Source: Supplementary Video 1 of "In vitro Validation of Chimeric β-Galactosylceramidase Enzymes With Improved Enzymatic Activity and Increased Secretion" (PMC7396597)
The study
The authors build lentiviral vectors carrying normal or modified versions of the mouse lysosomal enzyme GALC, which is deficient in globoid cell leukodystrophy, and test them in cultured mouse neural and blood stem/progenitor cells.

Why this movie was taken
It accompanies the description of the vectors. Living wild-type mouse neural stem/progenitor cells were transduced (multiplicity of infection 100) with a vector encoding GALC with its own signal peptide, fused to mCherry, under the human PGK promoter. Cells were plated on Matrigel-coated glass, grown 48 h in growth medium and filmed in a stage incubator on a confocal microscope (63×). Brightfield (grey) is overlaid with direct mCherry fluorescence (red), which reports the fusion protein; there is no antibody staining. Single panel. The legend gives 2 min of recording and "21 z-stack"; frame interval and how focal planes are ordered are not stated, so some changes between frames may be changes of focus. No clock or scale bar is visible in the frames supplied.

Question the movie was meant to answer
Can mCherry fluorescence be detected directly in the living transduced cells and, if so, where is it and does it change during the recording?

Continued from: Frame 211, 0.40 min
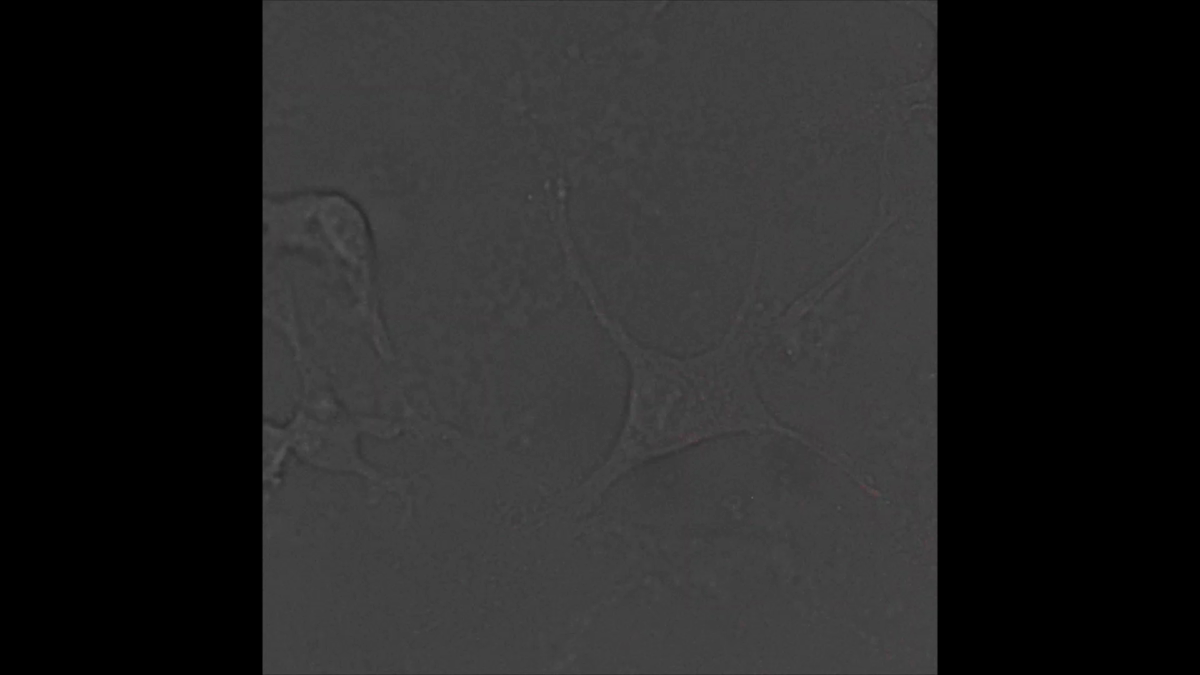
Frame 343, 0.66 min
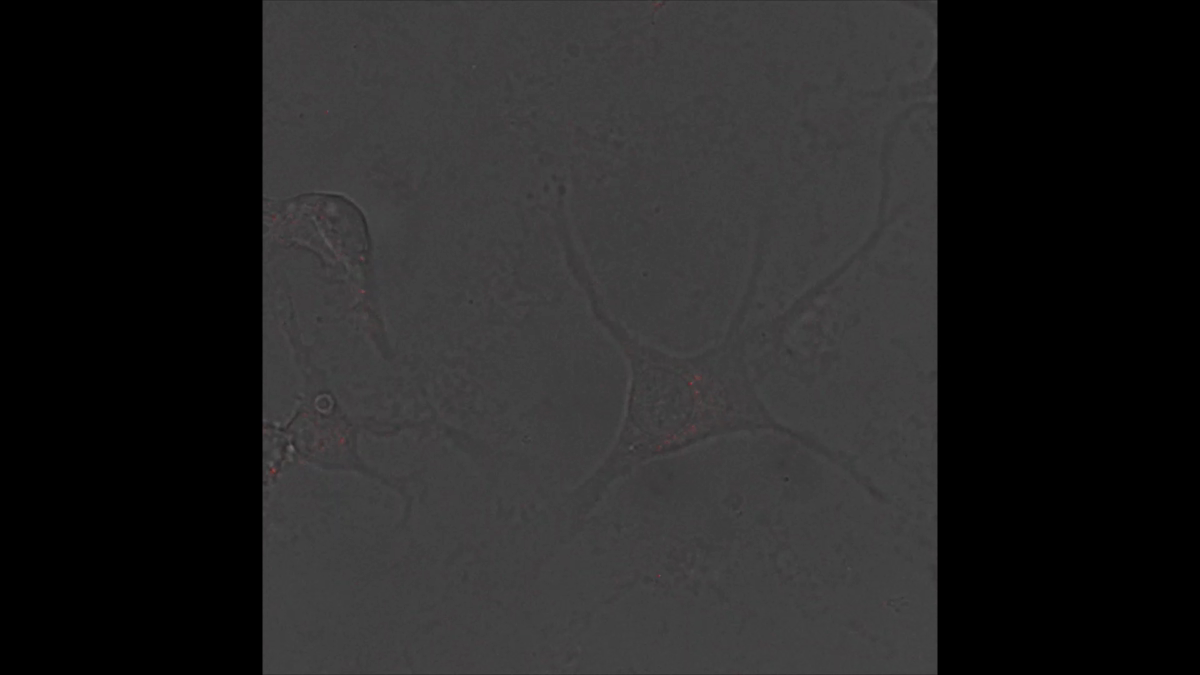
The central cell moves a vesicle loaded with GALC fusion out of its body and into the upper-left process, the first clear transport in the movie. A bright mCherry punctum leaves a neighbouring one on the upper rim of the nucleus and steps outward in every new image, covering about half a nuclear width in some 7 s if playback is real time. Focus alone would not do this: its neighbour stays put and fades in place, while the mover occupies each position only once. A fainter punctum seems to come down the same process toward the body. In other cells, kinesins carry lysosomes outward and dynein brings them back on microtubules (PMC9452499); a secretory carrier could travel the same way.

Most of the remaining rise and fall is depth, as in the first climb: process tips and the distal group light up first, then the body, then the left-hand neighbours, and finally the arc beside the nucleus. Strong mid-plane puncta mean that bleaching has not removed most of the signal.

Midway, the nucleus shows a clear oval boundary with puncta around its rim and almost none inside, as expected for an enzyme kept in membrane compartments. Three bright puncta in a row at the side of the body hold their positions, probably as paused or tethered endolysosomes, so moving and resting compartments coexist.

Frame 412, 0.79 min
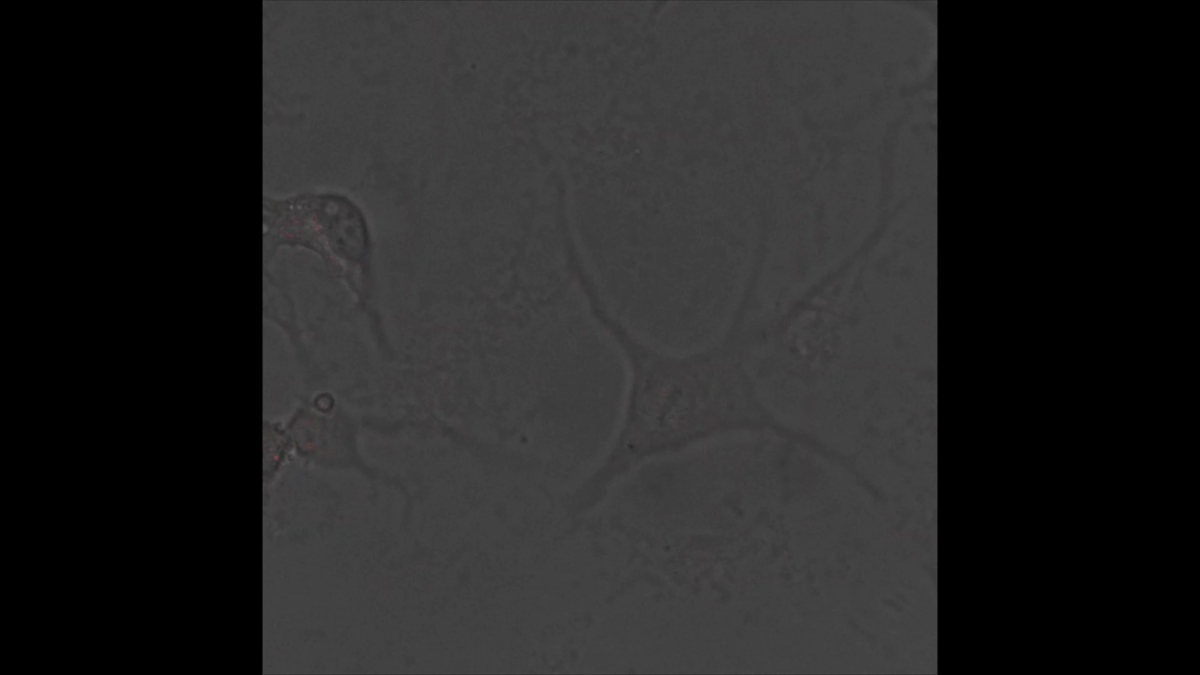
The cells keep the GALC fusion in compartments beside their nuclei, and a second climb through the upper planes finds them in much the same arrangement as the first. The central cell's perinuclear mCherry arc fades quickly, while its body and processes hold their shape. The lower left neighbour loses its scattered puncta, then shows a compact bright group at the edge of a rounded area, probably its nucleus, which dims by the end. The adjacent round body again passes from bright-rimmed through invisible to dark-rimmed, so focus explains the sequence better than secretion or breakdown.

In the upper neighbour, puncta at the base of its process fade first, and others then emerge beside the rounded nucleus with its dark, nucleolus-like granules. This suggests a perinuclear pool of endolysosomes, or Golgi, sitting higher in this taller cell.

The compact group's return at a similar depth suggests a lasting local cluster, although its individual vesicles could have been exchanged between passes.

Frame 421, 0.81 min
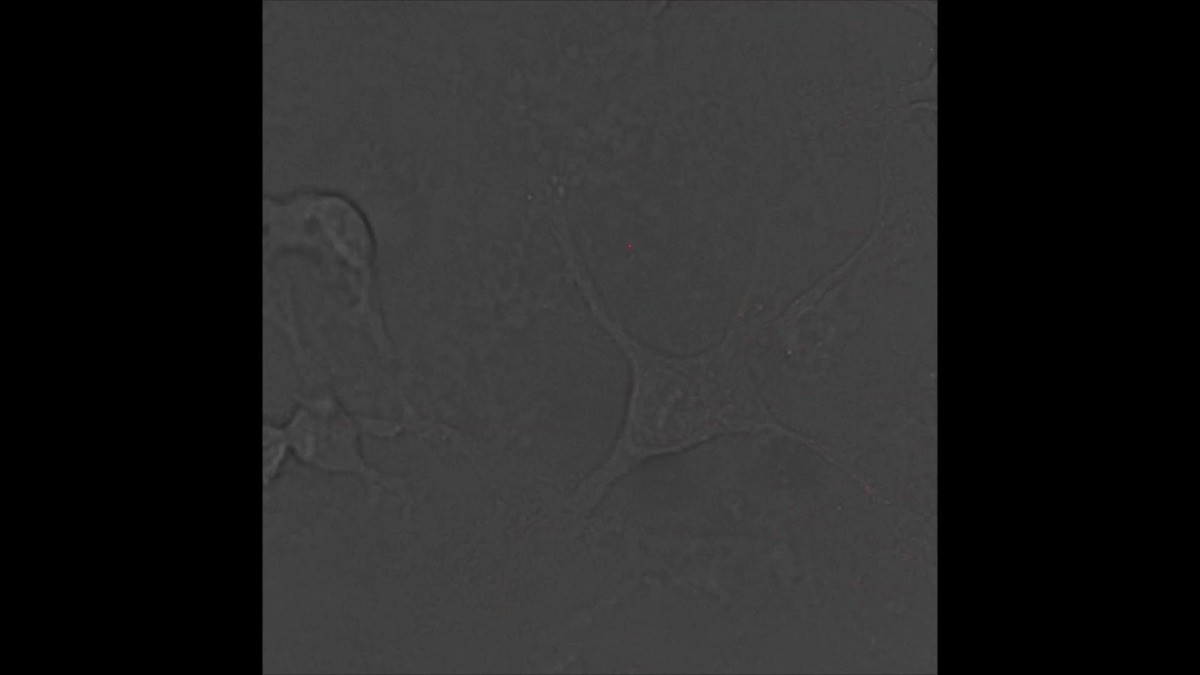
The central cell still keeps GALC fusion near the end of its lower process, but the loaded compartment is creeping back toward the body. At the start of this third focal pass a faint streak of mCherry returns there, with weak specks in the body and around the base of the upper process, while the left-hand neighbours lose their perinuclear puncta, nucleolus-like granules and dark-rimmed round body together. That simultaneous switch fits a return to the cell base better than sudden secretion or breakdown.

The streak lies about a fifth of a nuclear width nearer the body than the distal patch did at the start of the movie. The process tip itself is still at its old place in brightfield and the other outlines match, so the compartment has moved within the process rather than being carried by retraction. Slow inward transport of an endolysosome, probably by dynein, would fit; replacement by another vesicle arriving closer in cannot be excluded.

One isolated punctum appears beyond the cell edge; it could be noise, debris or released material, and is not evidence of secretion.

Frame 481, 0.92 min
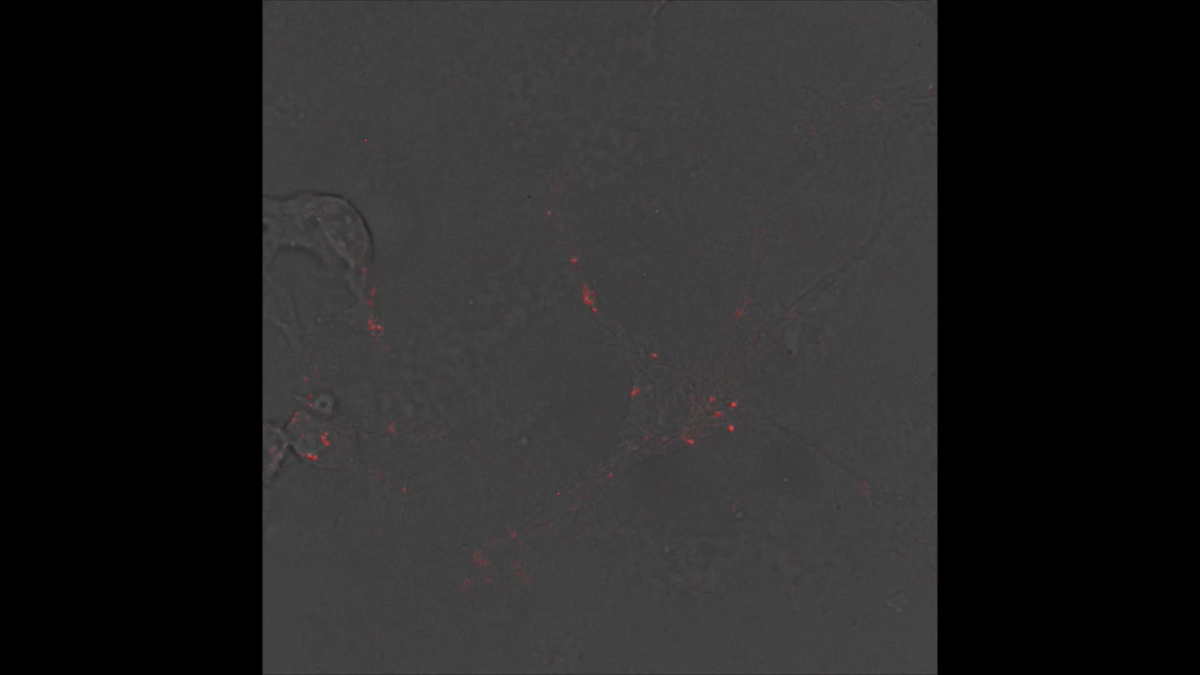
The central cell has redistributed GALC fusion along its branches, because this third climb finds loaded compartments where neither earlier climb showed them at any height. A sparse line of mCherry puncta now strings along the lower-left process from the body to the loose distal group, where there was almost nothing before. It suggests that the group lies in this cell's own process, and that the cell has just sent several endolysosomes or carriers along it, or drawn them back; the direction is not seen. In the upper-left process, a compact cluster sits where only faint beads lay one pass earlier, so vesicles have gathered there as well.

Within this climb, side-process puncta brighten first and are fading by the end, while the upper-left cluster appears later and stays strong, so the branches probably lie at different heights.

Several bright puncta at the side of the body hold position over successive planes, consistent with paused compartments. The middle one of the three now lies slightly nearer the nucleus than in the last pass, so even these are not rigidly fixed. The isolated punctum outside the cell vanished at once, which favours noise or a drifting particle. Strong mid-plane signal argues against severe bleaching.

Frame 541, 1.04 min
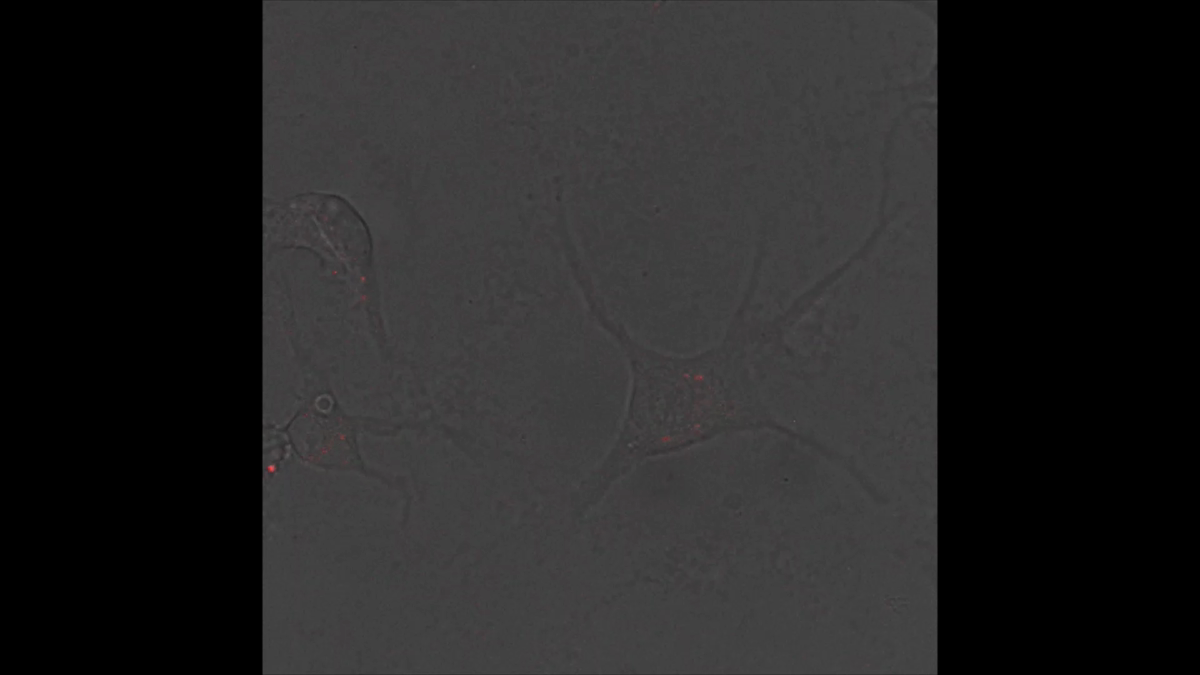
The cells still hold their higher, perinuclear pool of GALC fusion on this third climb through focus, so the arrangement has now recurred in three passes. In the central cell, the mCherry cluster in the upper process fades within a few planes as the process outline darkens, and the bright puncta at the side of the body go too. Other puncta then appear on opposite sides of the probable nucleus, consistent with endolysosomes around it; a single compact Golgi would explain this less easily.

In the upper neighbour, signal passes from the base of the process to puncta along the body's edge. One of these keeps its position over several planes, suggesting a paused or tethered compartment, though only briefly.

Beside the lower neighbour, one bright spot emerges among rounded granules and stays strong as nearby puncta dim, which argues against uniform bleaching. It could be a loaded lysosome, or autofluorescent material in a blebbing cell or debris.

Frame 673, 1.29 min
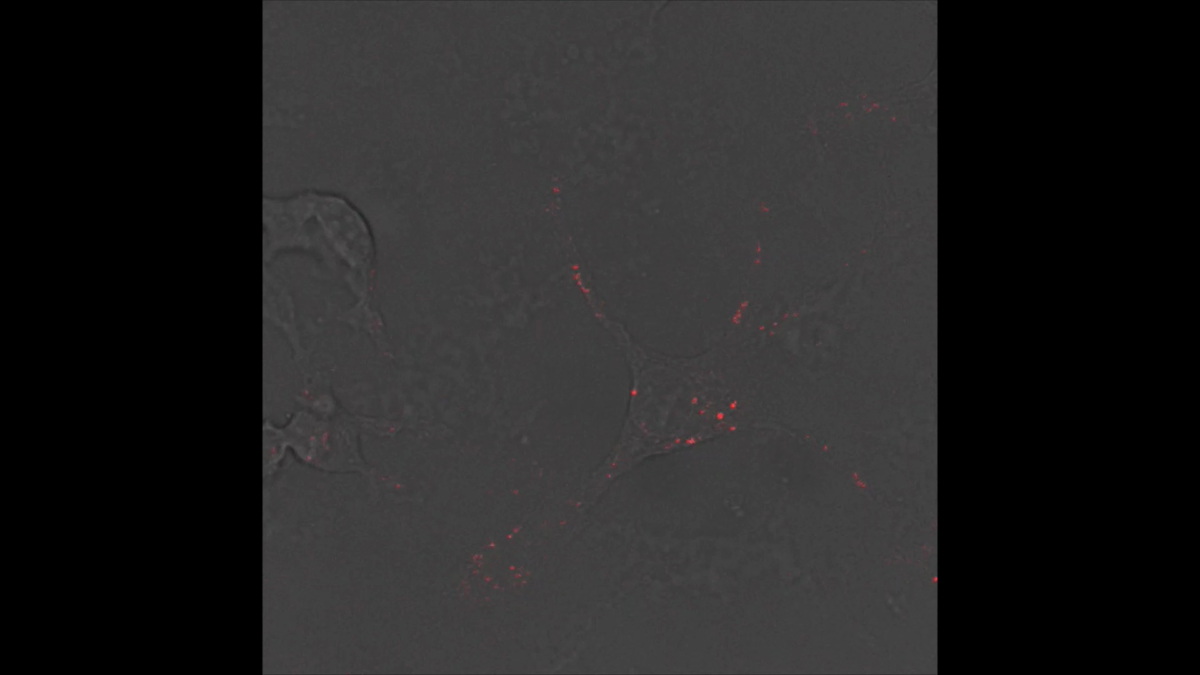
The central cell keeps GALC fusion in two pools, a few compartments beside its nucleus and many more along its branches, and it goes on rearranging the second. The perinuclear mCherry fades first, then the lower neighbour's compact puncta brighten briefly and dim, as in earlier climbs. The view drops to the cell base, and signal builds over the next few planes, in the lower-right process and body first, then in the upper-left beads and the distal group. This is a fourth focal series, and the order supports branches at different heights.

Puncta at the body's edges brighten in place, so they look paused rather than newly delivered. A line of beads again joins the body to the distal group, strengthening the case that it belongs to this cell, but most of its beads sit at different places from those one pass earlier. In the lower-right process, the outermost compartment lies still nearer the body. In other cells, kinesins carry lysosomes outward and dynein draws them back (PMC9452499); that balance could maintain both pools while single vesicles come and go. Strong signal on this pass argues against severe bleaching, but secretion from the branches remains untested.

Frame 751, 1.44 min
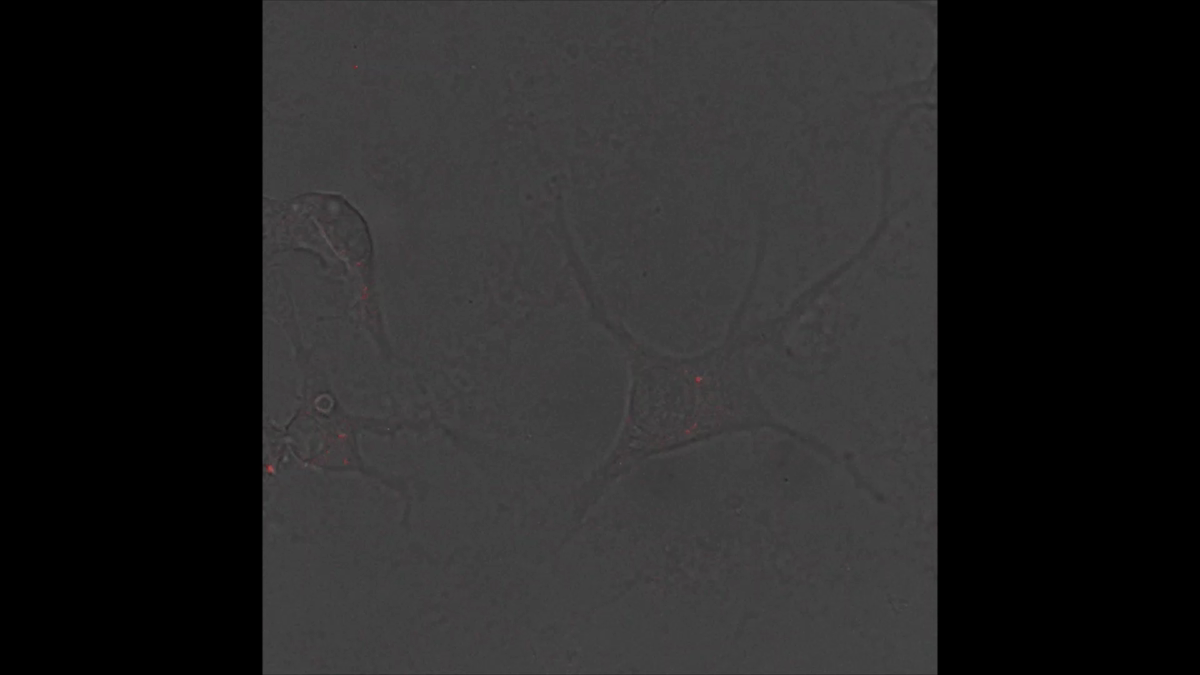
The central cell holds its GALC fusion at several levels, and this fourth climb repeats the earlier order: mCherry in the distal group and side processes fades first, the beaded cluster in the upper-left process lasts longer, and a few puncta around the probable nucleus remain. The recurring order suggests that this process leaves the body higher above the Matrigel than the others.

The bright puncta at the body's side dim one after another without shifting, so they probably lie at slightly different depths. One punctum at the base of the upper-left process holds for several planes, and another beside the nucleus stays put until the end. These look like paused or tethered endolysosomes, although short runs between planes could be missed.

As the large puncta fade, a fine, faint grain shows through the cytoplasm beside the nucleus. It could be newly made fusion in the ER or small carriers, or simply blur from vesicles above and below. The left-hand neighbours brighten while the central cell dims, which again argues against uniform bleaching.

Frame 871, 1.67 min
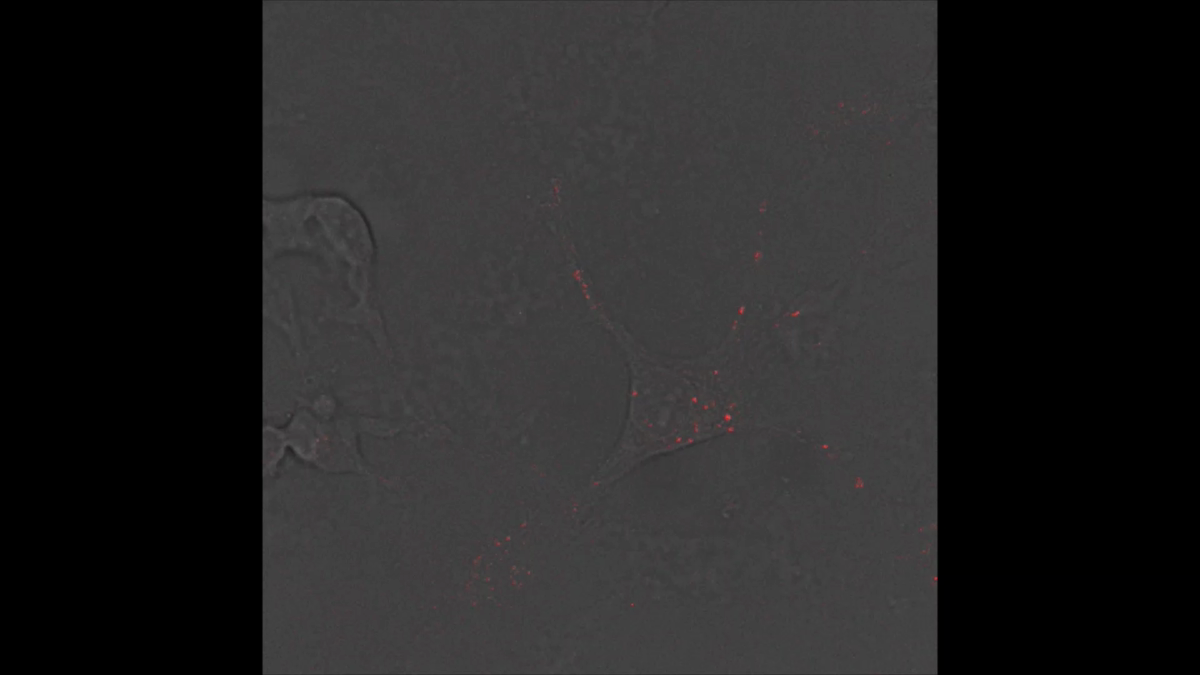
The central cell holds about as much GALC fusion after four climbs through focus as at the start, but it has shifted some of it, so the pattern is a changing balance of resting and moving compartments. Its perinuclear mCherry fades first, while a compact punctum in the lower neighbour brightens and dims, as before. The view then drops to the cell base, and bright puncta fill the body and branches again.

The outermost compartment in the lower-right process reappears about a quarter of a nuclear width closer to the body than at the start, while a bead nearer the body lies farther out than it first did. Opposite shifts in one process fit two-way transport, not retraction or stage drift. Over the fourth pass, the upper-left process held over half as much signal again as in the first, although the field's total did not rise, so its extra vesicles probably came from the body rather than from new synthesis.

Many of the brightest puncta lie on the side of the body where the lower-right process leaves, close to their earlier sites; endolysosomes may be tethered at this junction. Field-wide signal in the fourth pass was within a tenth of the first, so bleaching is slight, though synthesis could mask a little.

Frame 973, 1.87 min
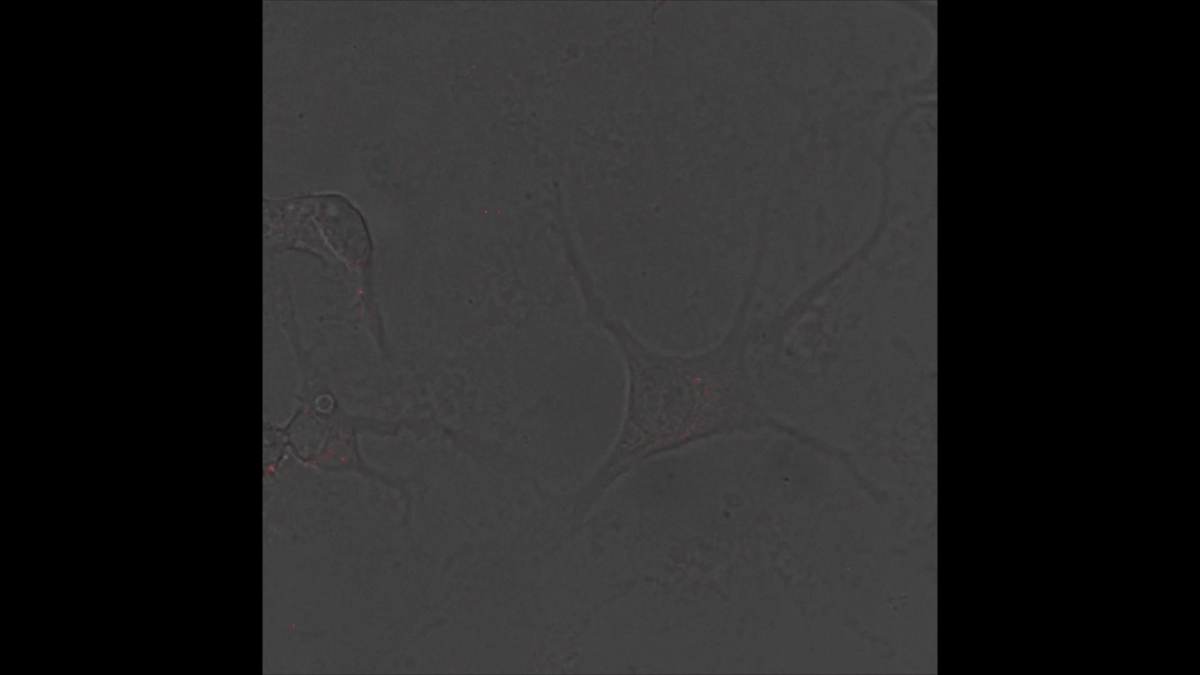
The central cell holds its GALC fusion in much the same depth arrangement on this fifth climb, with peripheral stores low and a small perinuclear pool high. mCherry in the lower-right process and distal group fades first. The compact cluster in the upper-left process lasts longer, and a few puncta beside the nucleus go last, leaving a fine grain on one side of its oval outline.

Signal in both upper branches seems to creep toward the body before fading. This could be retrograde, dynein-driven transport, but the simpler reading is that each branch slopes up into the body, since individual compartments mostly hold their places while the outer ones fade first.

Three puncta in a row at the side of the body hold position until they fade, probably as paused endolysosomes. Two of them, and one on the nuclear rim, have kept almost the same sites in all five passes, whereas puncta along the upper-left and lower-left processes lie at new places each time. The cell therefore seems to keep a tethered set around the body and a mobile set in the branches. The lower neighbour brightens while the central cell dims, again arguing against uniform bleaching. Which organelles these are remains unknown.

